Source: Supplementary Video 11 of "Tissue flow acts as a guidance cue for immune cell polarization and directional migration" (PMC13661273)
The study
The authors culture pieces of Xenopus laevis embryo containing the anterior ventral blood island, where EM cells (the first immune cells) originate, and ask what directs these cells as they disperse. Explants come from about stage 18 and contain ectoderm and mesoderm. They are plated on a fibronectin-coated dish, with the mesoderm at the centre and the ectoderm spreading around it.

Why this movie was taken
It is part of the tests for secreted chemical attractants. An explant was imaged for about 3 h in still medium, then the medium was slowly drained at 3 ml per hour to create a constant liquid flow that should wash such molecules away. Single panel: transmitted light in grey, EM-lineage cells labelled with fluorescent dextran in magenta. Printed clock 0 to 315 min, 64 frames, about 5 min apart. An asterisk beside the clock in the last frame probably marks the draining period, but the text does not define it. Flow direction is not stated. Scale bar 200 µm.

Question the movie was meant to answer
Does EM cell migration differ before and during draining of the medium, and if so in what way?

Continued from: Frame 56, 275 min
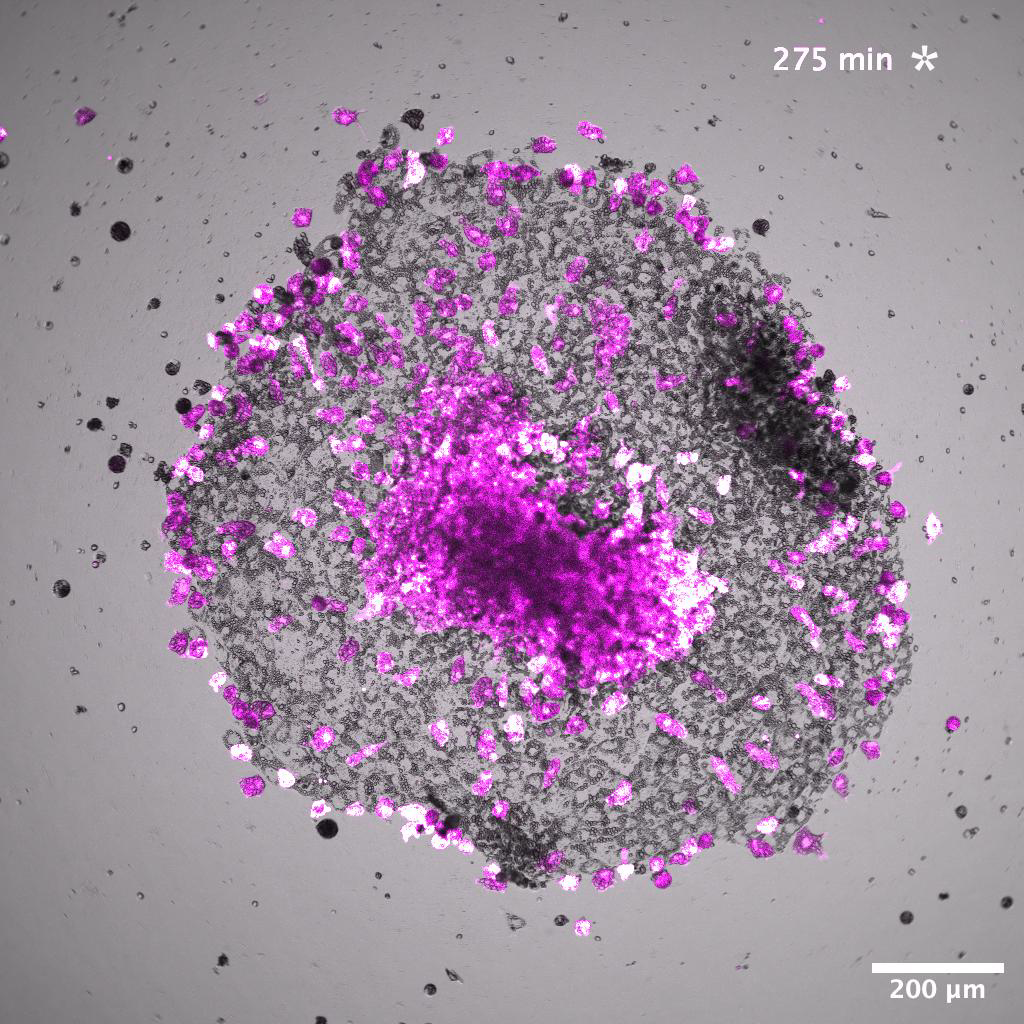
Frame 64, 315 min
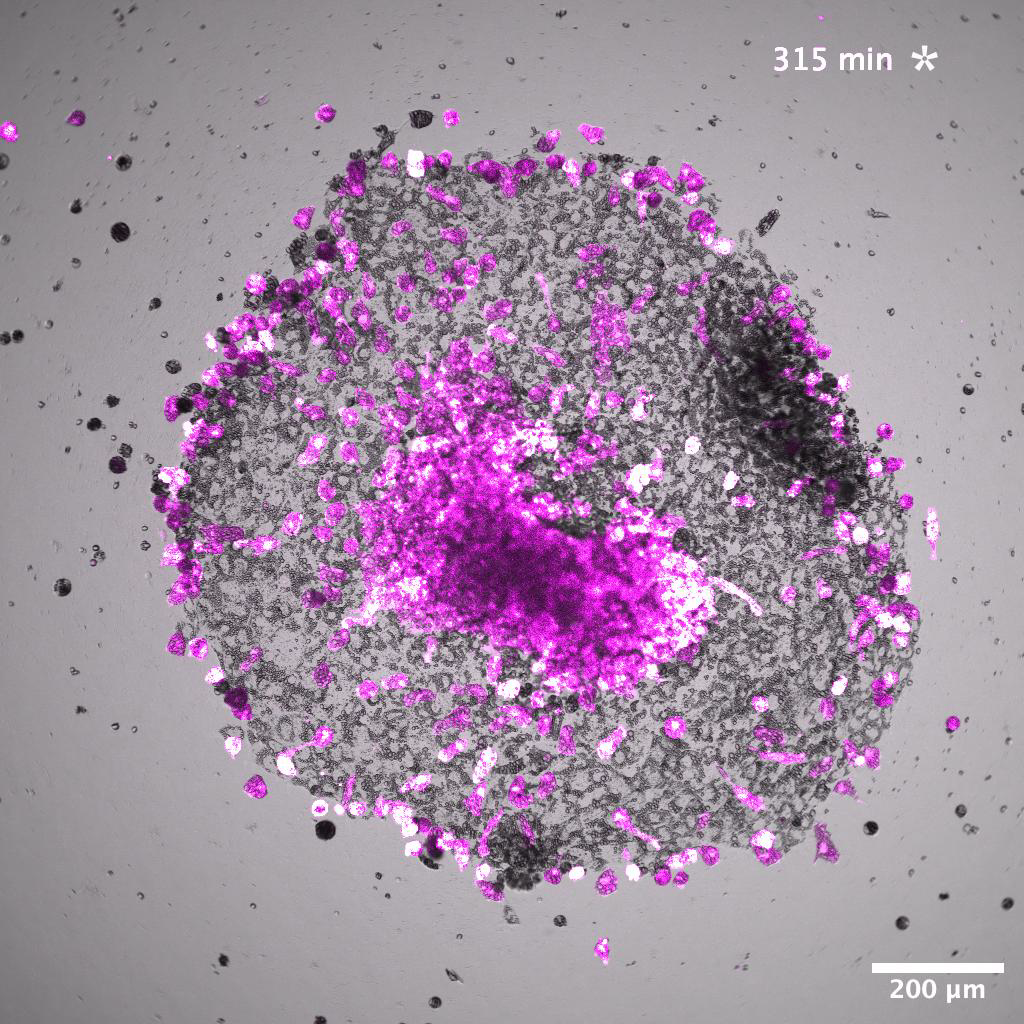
EM cells still leave the mesoderm and crawl outward after about two and a half hours of probable draining. On the formerly poor flank, one cell covers nearly 90 µm in 40 minutes and a spindle covers about 60 µm to reach the inner margin, within the still-medium range. A rounded neighbour stays put but extends a thin process toward the rim. The mesoderm edge releases more separate cells, and a cleft opens between its far lobe and core. From the bright tip, a process about 75–80 µm long emerges by 295 min and reaches about 90 µm by 315, its base apparently still touching the tip, so protrusion there precedes any detachment.

Cells on bare dish change shape and shift in different directions, favouring crawling over flow-assisted transport for these escapees.

Overall, draining produces no slowing, skew or loss of outward bias: median progress stays near 0.65–0.7 µm/min, about 70% of steps point outward before and after, and any common drift is far smaller than the outward movement. Dispersal therefore probably does not need a washable, long-range gradient; contact repulsion or local cues fit better. Small effects and trapped attractants remain possible, and this explant has no late unflowed counterpart.

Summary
The explant works as a source with an edge that holds cells. Embryonic myeloid (EM) cells separate from the central mesoderm, crawl individually across the ectoderm, and mostly stop at its margin. At 0 min they already line much of the rim. In still medium, the fastest followed cells advance roughly 2–4 µm/min, but median net progress is only about 0.7 µm/min, while the ectoderm widens by only about a tenth over the whole movie, so the cells move relative to the sheet. Supply is uneven: the side facing the thick ectoderm releases many cells by 75 min, whereas the opposite flank empties to fewer than half its cells by 120 min. By 155 min the mesoderm's far lobe is loosening into separate cells.

Draining is probably marked by the asterisk, from 170 min; loose bodies already shift at 165 min, when the dish was probably handled. EM cells continue outward, and the poor flank starts refilling by 180–195 min. By 315 min that flank is well populated, the rim is densely lined, and the mesoderm is frayed. Loss of adhesion followed by contact repulsion would explain this, as could fixed local cues, but neither mechanism is shown directly.

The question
EM cell migration shows no detectable difference before and during draining. Across the open sheet, median net speed is about 0.7 µm/min in still medium and 0.65–0.7 during draining, the fastest tenth exceed about 1.4–1.5 µm/min in both, and about 70% of steps point away from the mesoderm in both. Common drift during draining is below 0.1 µm/min, against about 0.3 µm/min outward, although loose bodies swept across the dish show that liquid moved. More cells enter the poor flank during draining, but progressive loosening of the mesoderm could account for that; control explants in the study's other movies also go on loosening for hours.

The movie answers clearly against a strong effect, but not against small changes in speed or persistence. It makes a washable long-range attractant unlikely as the main guide. Matrix-bound or trapped molecules remain possible, and only one drained explant is shown, with no late unflowed period of its own.

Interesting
First, the ectoderm rim retains EM cells, during draining too, although a few escape, some before any flow. It may offer preferred adhesion, matrix or a mechanical boundary. I am confident of the retention, not its cause. Tracking cells at cut or micropatterned edges, with matrix staining, would test this.

Second, an elongated labelled clump on the sheet toward the thick ectoderm stays nearly in place from 0 to 315 min while separate cells pass around it. It may be a cohesive mesoderm fragment, or cells that have not lost adhesion. I am fairly confident it persists, but not of its identity. Staining for myeloid markers and cadherins, then disrupting adhesion, would test this.

Third, the poor flank's supply returns almost exactly as draining begins, when one cell leaves the mesoderm and covers roughly 90–100 µm in 20 minutes; its open sheet then goes from about a dozen labelled spots at 120–150 min to about 80 at 315. A delayed, local loss of adhesion could time this, but so could handling or flow. I am confident of the change and unsure of the cause. Undrained explants imaged equally long, with a cadherin reporter, would separate these.

